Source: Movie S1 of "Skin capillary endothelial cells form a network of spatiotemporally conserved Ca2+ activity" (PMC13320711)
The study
The authors use two-photon microscopy through intact skin of live, anaesthetised adult mice (2 to 4 months old) to follow calcium in the endothelial cells that line the capillaries of hairless palmoplantar skin, and ask how this activity is organised and regulated.

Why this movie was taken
It is part of the baseline description, in uninjured, untreated skin. Genotype: VECadCreER; LSL-GCaMP6s; LSL-H2B-mCherry; tamoxifen switches on both reporters in endothelial cells only. Green: GCaMP6s, a calcium sensor, brighter when calcium rises. Magenta: H2B-mCherry, endothelial nuclei, used to locate single cells. Single panel with a printed clock starting at 00:00. The recording is 300 frames, 3.44 s apart (17 min 12 s); the plexus was imaged in 5 optical sections over 12 µm depth. Scale bar 20 µm. The time-lapse is followed by a still maximum intensity projection of GCaMP6s over the recording, in a fire colour scale (Lo to Hi); this is a summary image, not a time point.

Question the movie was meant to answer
What does calcium do in the capillary endothelial cells of undisturbed skin, and how do cells compare in space and time?

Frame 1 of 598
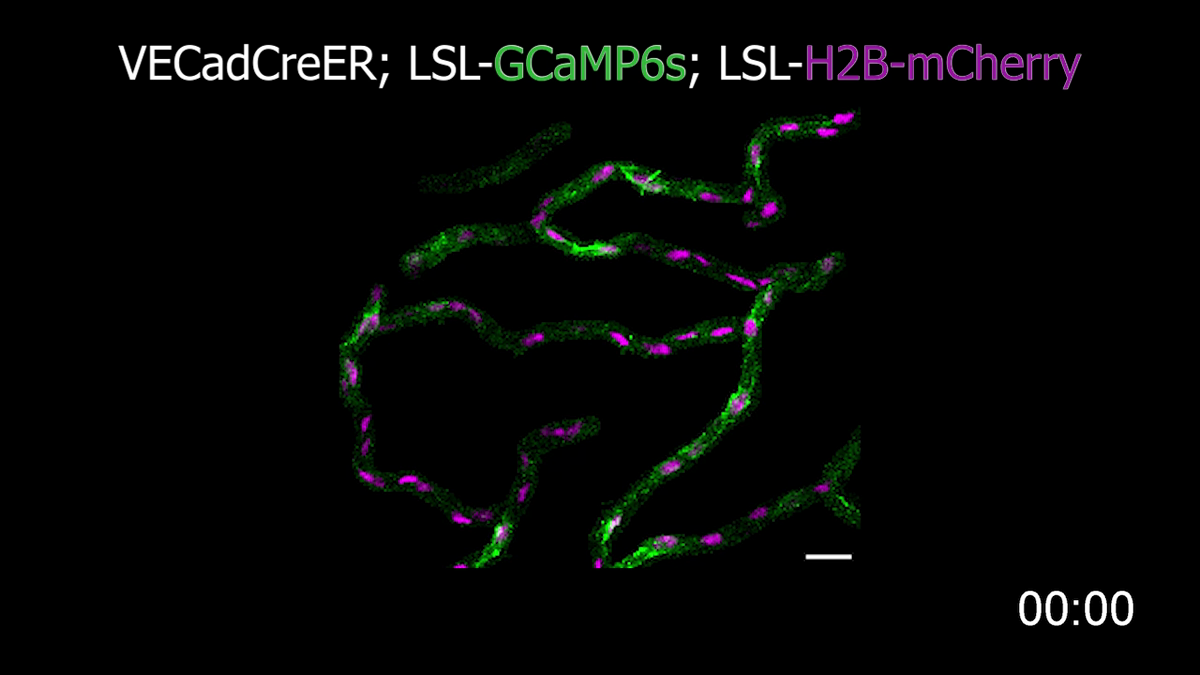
Capillary endothelial cells form these tubes, each a thin cell curved around the lumen and joined to its neighbours. Their nuclei, marked by H2B-mCherry, lie along vessels roughly 7 to 10 µm wide, mostly elongated with the vessel axis, so activity can be assigned to single cells. The tubes branch into a plexus, and the apparent blind ends are probably where vessels leave the 12 µm imaged depth.

In endothelium generally, resting cytosolic calcium is kept low by pumps. Flow or receptor ligands can raise it through IP3-triggered release from the endoplasmic reticulum or entry through membrane channels, and calcium then influences nitric oxide production, junctions and gene expression. GCaMP6s will show whether cells here fire without injury, how often, and whether neighbours fire together.

At time zero, most cells are dim, consistent with low calcium, while a few stand out: stretches beside nuclei on both limbs of the upper loop, patches along the long descending capillary, and segments at the lower edge of the field. This suggests calcium differs between cells even within one vessel. A single frame cannot separate a calcium rise from higher reporter expression or imaging depth; only change over time can. The sharp crossing streaks on the upper loop extend past the wall, so I would not yet assign them to a cell.

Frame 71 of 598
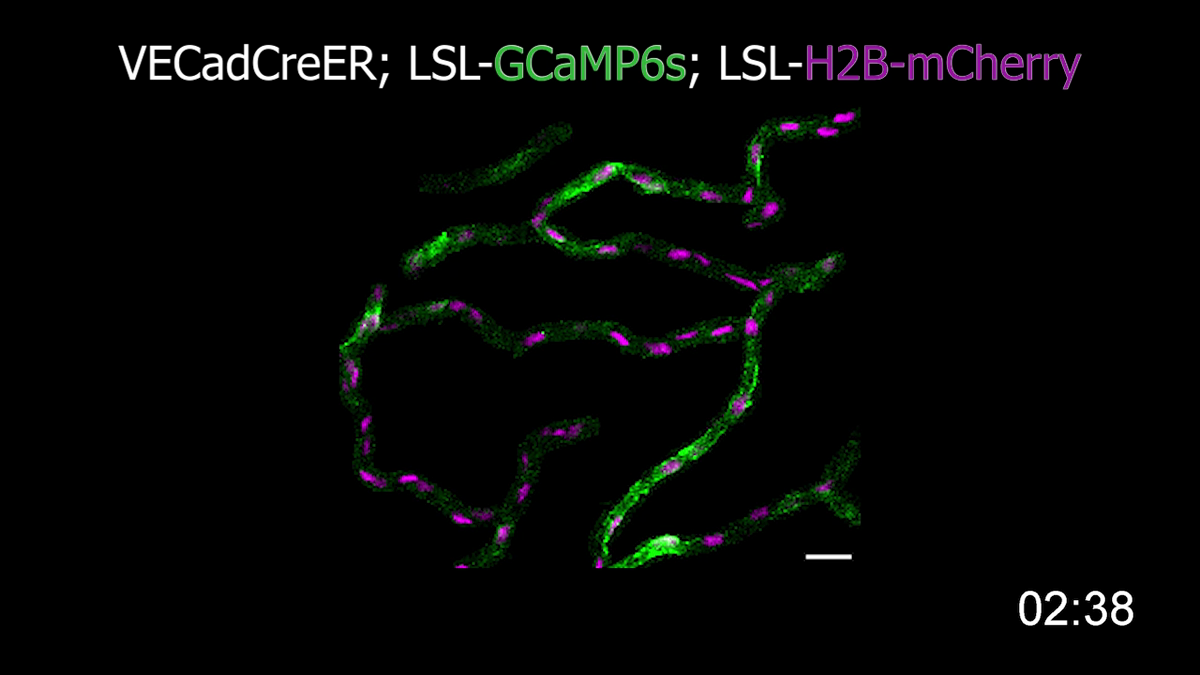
Individual endothelial cells are raising and clearing calcium spontaneously, in uninjured skin. GCaMP6s brightens and fades over short stretches while the H2B-mCherry nuclei stay in place, so these are calcium changes, not fixed differences in expression or depth. The bright cells on the upper loop are dim by 00:51. Cells at both ends of the middle capillary are bright at 00:51 and back to baseline by 01:19, while the cells between them stay dim. GCaMP6s decays within seconds, so signals lasting tens of seconds reflect calcium itself, probably store release or channel entry followed by pumping.

Cells differ in tempo. A cell near the lower right branch point fires sharply at 00:20, again near 00:48, then stays raised but fluctuating from about 01:15 to 02:10. The long descending capillary is active repeatedly, in shifting segments, the left corner cell peaks at 01:29, and a cell at the lower edge is now strongly raised. Most cells on the left descending vessel remain quiet.

On the upper limb of the upper loop, a rise begins near the left bend at 02:24 and reaches the apex by 02:38, about 20 µm in roughly 10 s, so calcium can travel through a stretch, within one cell or across a border. Otherwise signals stay local, with no plexus-wide wave, arguing against one shared trigger such as a global flow change.

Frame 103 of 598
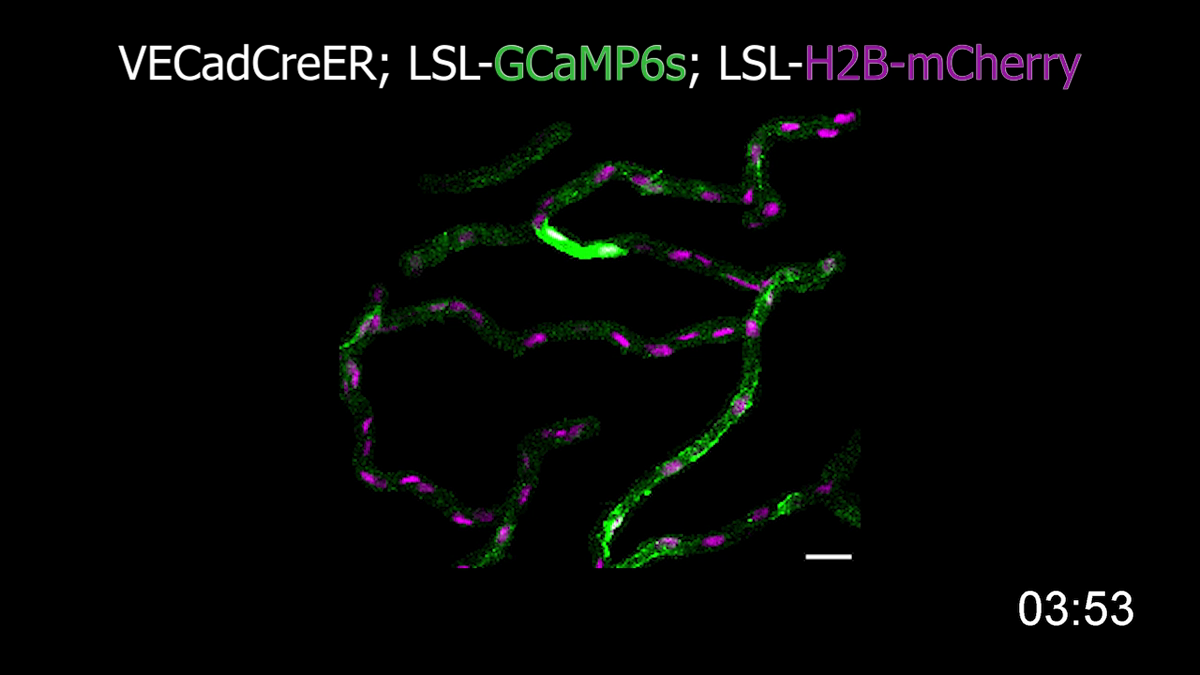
Neighbouring endothelial cells on the same vessel run calcium on different schedules. On the lower limb of the upper loop, GCaMP6s first rises between two nuclei and around the right one at 02:52. It is strongest around the left nucleus at 03:05 to 03:16, when the right has already fallen, sags by 03:26, then climbs to its peak over both nuclei by 03:53. Two adjoining cells firing out of step and then together would explain this, as would one cell shifting calcium within itself. The cells beyond either end stay dim, so even this strong rise is not passed on. That need not mean absent gap junctions: in intact arteries, spontaneous calcium releases also stayed within single cells although endothelial cells are coupled [PMC4836367]. Coupling too slow for calcium or IP3, or neighbours not excitable enough, could each explain it here.

Other cells pulse. At the lower end of the descending capillary, calcium is high at 03:05, low at 03:26 and high again by 03:53, while its upper segment peaks separately near 03:16. Repeats within a minute suit cycles of IP3-driven release and re-uptake, though channel entry could do the same. Most cells in the middle of the central capillary and down the left vessel remain quiet, so activity recurs in a subset.

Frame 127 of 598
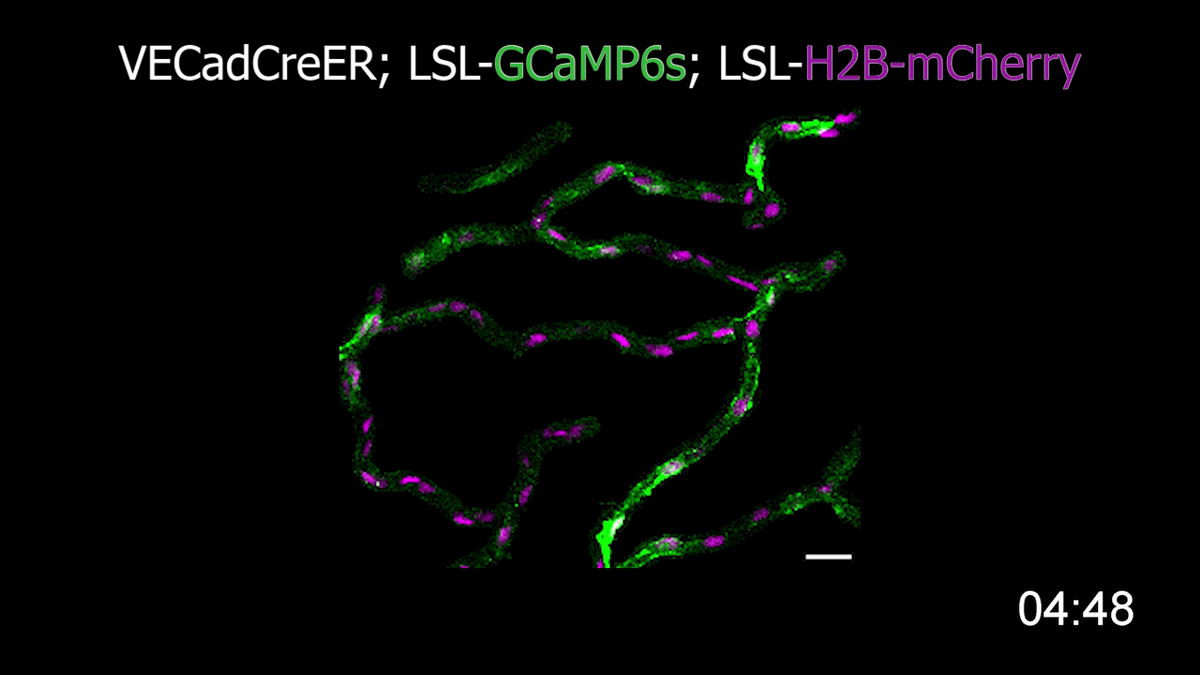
The paired-nucleus stretch on the lower limb of the upper loop is now ending its long calcium rise. GCaMP6s starts to thin at 04:11, fades first around the left nucleus, persists toward the right one, and is near baseline by 04:48. This uneven decline over tens of seconds suggests release or entry winding down as pumps clear calcium, though two cells recovering separately would look similar.

Other cells fire more briefly. On the upper limb, the area that was bright at time zero rises by 04:11, holds a plateau to 04:35 and is near baseline by 04:45, so the same cell probably refires. Cells at the right branch point peak around 04:21 to 04:28, while the lower-right cell pulses near 04:00 and 04:21. The lower end of the descending capillary starts a strong rise at 04:24 and is still high.

At the upper right, calcium flickers at the outermost nuclei at 04:21, floods the cell there from 04:38, and appears in the next cell, around the bend, at 04:45. The bend cell lights first in its half away from the active cell, while the part between them stays dim. The few seconds' delay could mean limited spread, but that starting point favours independent firing or a common trigger. Much of the central and left vessels stays quiet.

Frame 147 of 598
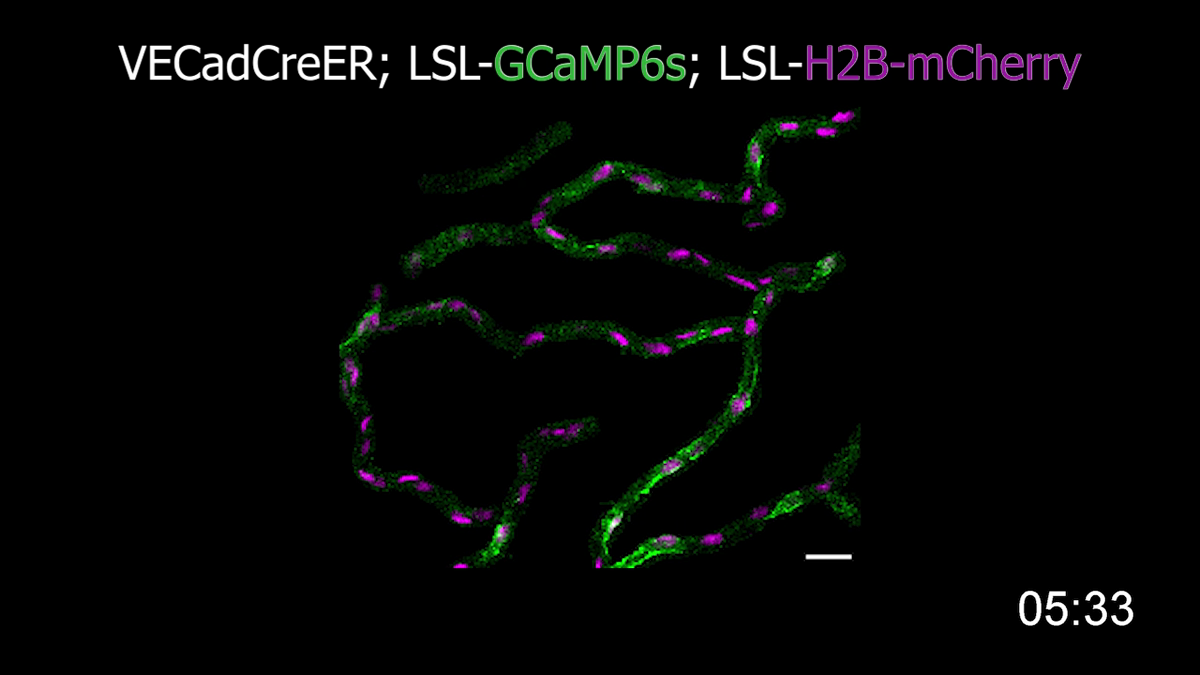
At the upper right, endothelial cells on one vessel clear calcium at different times. GCaMP6s falls first near the far nuclei, while the cell around the bend climbs to a peak around 05:06 to 05:16, spreads over its nucleus and is nearly down by 05:33. Its signal ends sharply at the branch below, where adjoining cells stay dim. This fits a cell border that passes on little calcium or IP3, or neighbours that are not ready to respond.

On the upper loop, calcium rises modestly along the upper limb at 05:09, reaches the left bend by 05:16, and is strongest around the left nucleus of the lower limb at 05:23. The order suggests local spread over tens of micrometres. The earlier small rise on the lower limb, at 05:02 to 05:06, lay around the right nucleus and had ended, so it does not explain this one, but staggered independent firing is still possible.

The lower descending capillary stays high until about 05:16, then eases. On the mostly quiet left network, a cell near the lower junction switches on between 05:26 and 05:33. It had already fired near 01:32 and 02:00, so it is one of the intermittently active cells, set among neighbours that have stayed low.

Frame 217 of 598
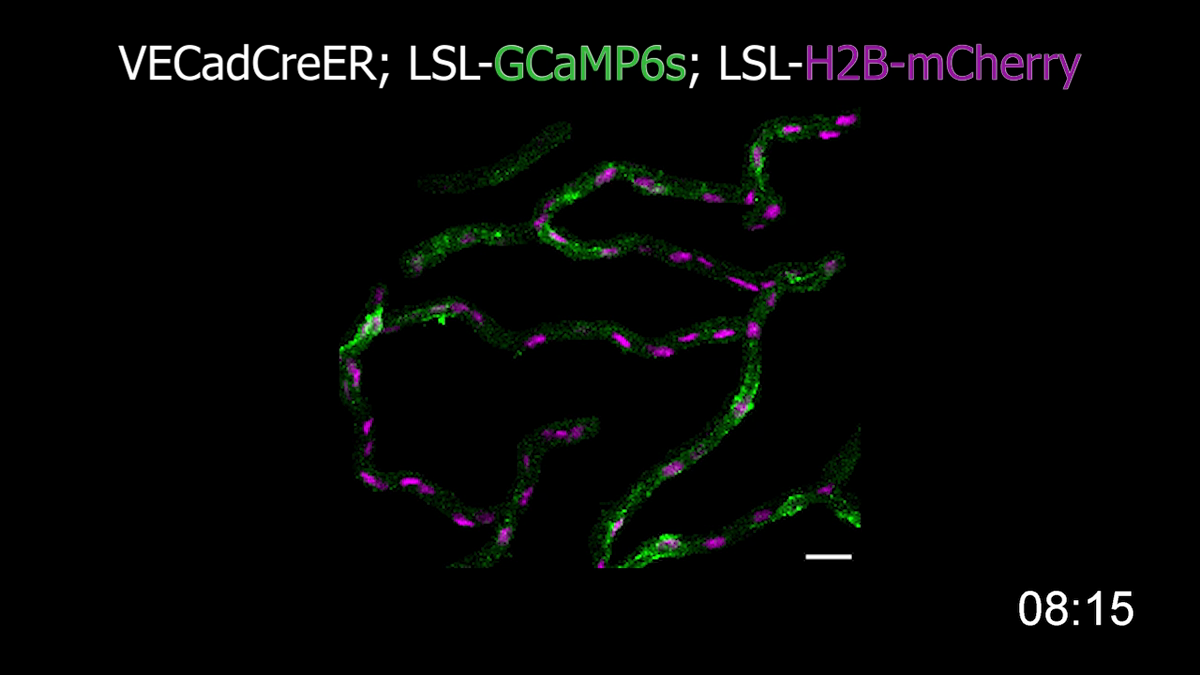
The same endothelial cells keep firing, so activity seems to be a lasting property of particular cells or of their local surroundings. On the lower limb of the upper loop, the paired-nucleus stretch refires as a train of pulses: between the nuclei, GCaMP6s peaks at about 05:50, 06:11, 06:35 and 06:59, and around the right nucleus also at 06:25, with smaller rises after 07:13 before baseline near 07:51. Pulses every 20 to 25 s suit cycles of calcium release and re-uptake better than one rise slowly running down, though pulsed entry is possible.

Along the descending capillary, calcium is high in the upper cell at 06:01, near the lower end at about 07:16, and in the upper cell again from 07:34 to 07:47. Neighbours in one vessel thus alternate, which argues against flow driving them all together, though local flow differences could contribute.

At the left end of the middle capillary, one cell fires at 06:52 and is quiet by 07:20; the adjoining corner cell rises by 07:47 and is strong to 08:15. That delay makes direct spread unlikely. The capillary's right end has a smaller rise at 07:03, so its two ends again fire close together, as at 00:51, while the middle stays low; this may be chance. Most of the left vessel also stays low.

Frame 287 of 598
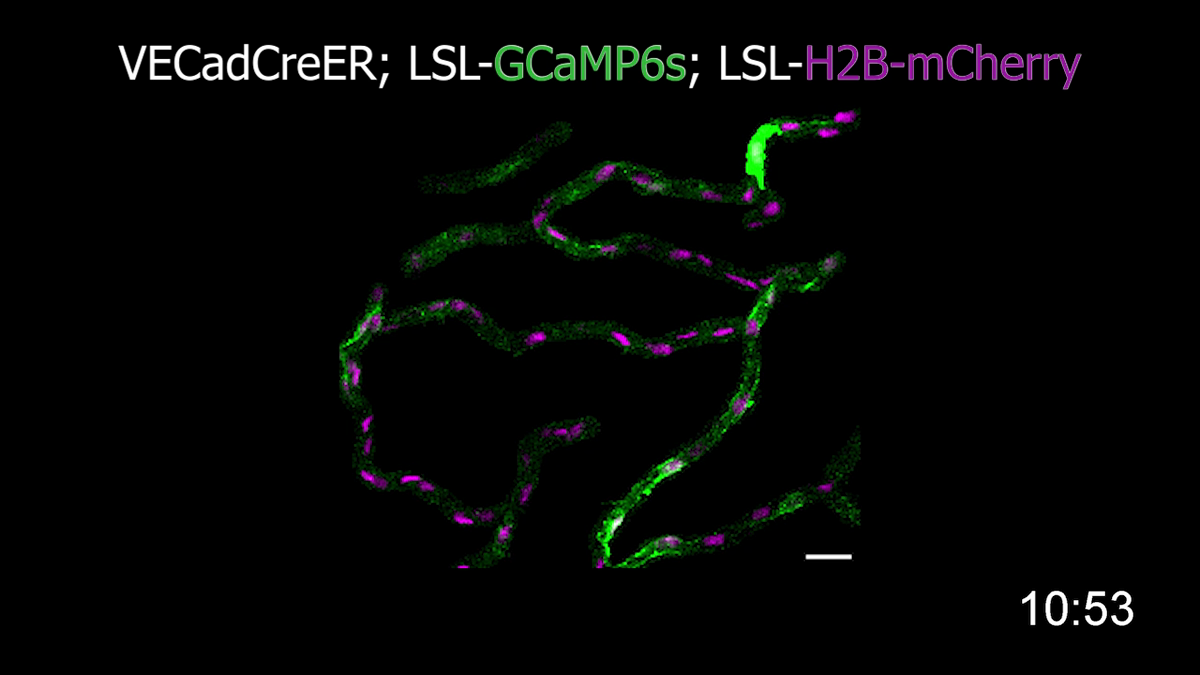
Capillary endothelial cells differ in how often they fire. Near the lower-left junction, one cell shows high GCaMP6s at 08:42, is low at 09:06 and 09:34, fires at 10:02 and is quiet again by 10:26, while its neighbours stay dim. The cell around the upper-right bend, dim since its 05:16 peak apart from one brief small rise near 05:57, goes from baseline to bright along its whole length within one 3.4 s interval at about 10:46 and is at its peak by 10:53. This signal again stops at the branch below, which strengthens the idea of a cell border that passes on little calcium or IP3.

On the lower limb of the upper loop, calcium starts around the left nucleus at 08:18, fills the paired-nucleus stretch by 08:42, concentrates near the right nucleus at 09:06, shifts back to the left by 09:24 to 09:34, and is near baseline by 09:44. The lead changes sides within one episode, so two cells firing out of step now seems likelier than a fixed wave direction.

The cell beside the left corner fires again from 08:32 to 09:13, and the corner cell itself follows with a strong rise from 09:34 to 09:55, again too late for simple direct spread. The descending capillary keeps firing in segments, probably through repeated release and re-uptake, while the middle capillary's central cells stay quiet.

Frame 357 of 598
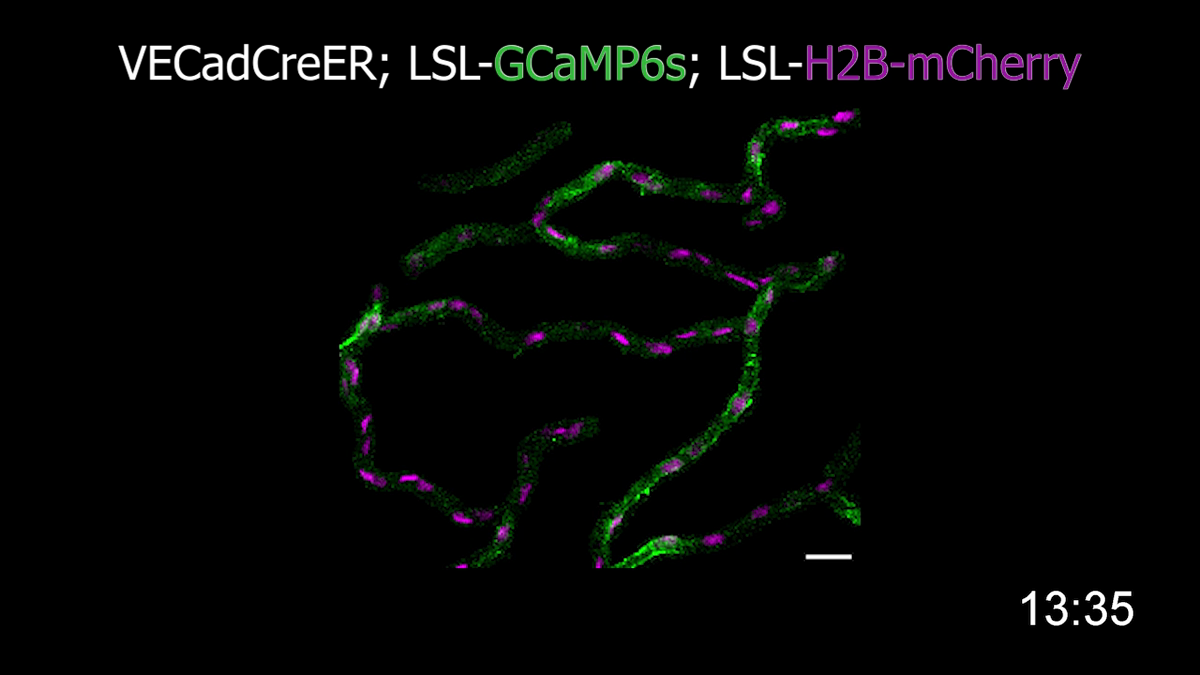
Strong calcium rises in single endothelial cells end without recruiting the vessel, and the same cells soon fire again. The upper-right bend cell clears most of its GCaMP6s signal between 10:53 and 11:21. The cell near the far nuclei beyond it fires at 12:16, when the bend is already low. Earlier the far cell led, so the order has reversed and the gap is over a minute, which favours independent firing over direct spread.

On the lower limb of the upper loop, calcium is high between the paired nuclei at 11:21, low at 11:48, and high again from about 12:00, reaching the left nucleus at 12:16. This suits repeated release and re-uptake, in one cell or two neighbours out of step.

The descending capillary is active above its junction with the middle capillary at 10:53, then just below it at 11:24; limited spread is possible there. Its lower end fires briefly at 11:34, is high from 11:55 to 12:23, falls by 12:36, and is high again from 12:50 to 13:04, now together with the segment above it.

Beside the lower-right branch point, one cell switches on sharply at 11:52 and stays raised for about a minute, so a cell that had mostly pulsed can also sustain calcium. The left corner cell climbs again by 13:07, while the central middle capillary and most of the left vessel remain quiet.

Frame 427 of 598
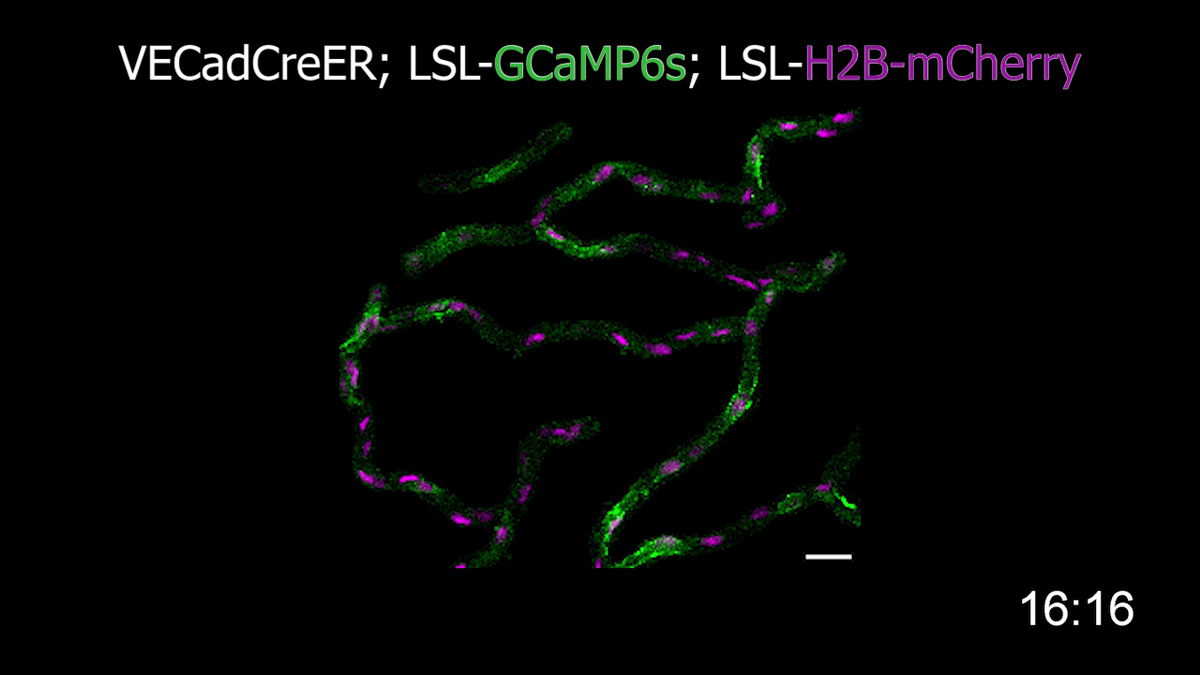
Several endothelial cells that had seemed almost silent now fire, so part of that quiet group is better described as rarely active. On the left vessel, the cell just below the corner raises GCaMP6s from 14:44 to 14:57 and is dim by 15:15. A cell farther down, near the lower bend, rises at 15:21, peaks at 15:28 and is near baseline by 15:49. Both had shown only weak brief rises before, near 02:48 and 05:40. Near the blind end of the adjoining lower-left branch, another quiet cell rises modestly from 15:35 to 15:49. The cells between these stay low, so direct spread is unlikely.

The corner cell is high at 13:38, low at 14:44 when its lower neighbour rises, and moderately raised again at 15:21. Adjoining cells thus alternate, probably because each runs its own cycle of release or entry and re-uptake.

On the lower limb of the upper loop, a weak rise around the left nucleus at 14:06 precedes a stronger one between the nuclei and toward the right at 14:20 to 14:30, back to baseline by 14:37. Separate brief pulses follow on the right side at 15:08 and, mainly left and middle, at 16:06 to 16:10, so movement within one cell remains possible but the leading side varies. The descending capillary's lower end also remains active, while the central middle capillary stays mostly low.

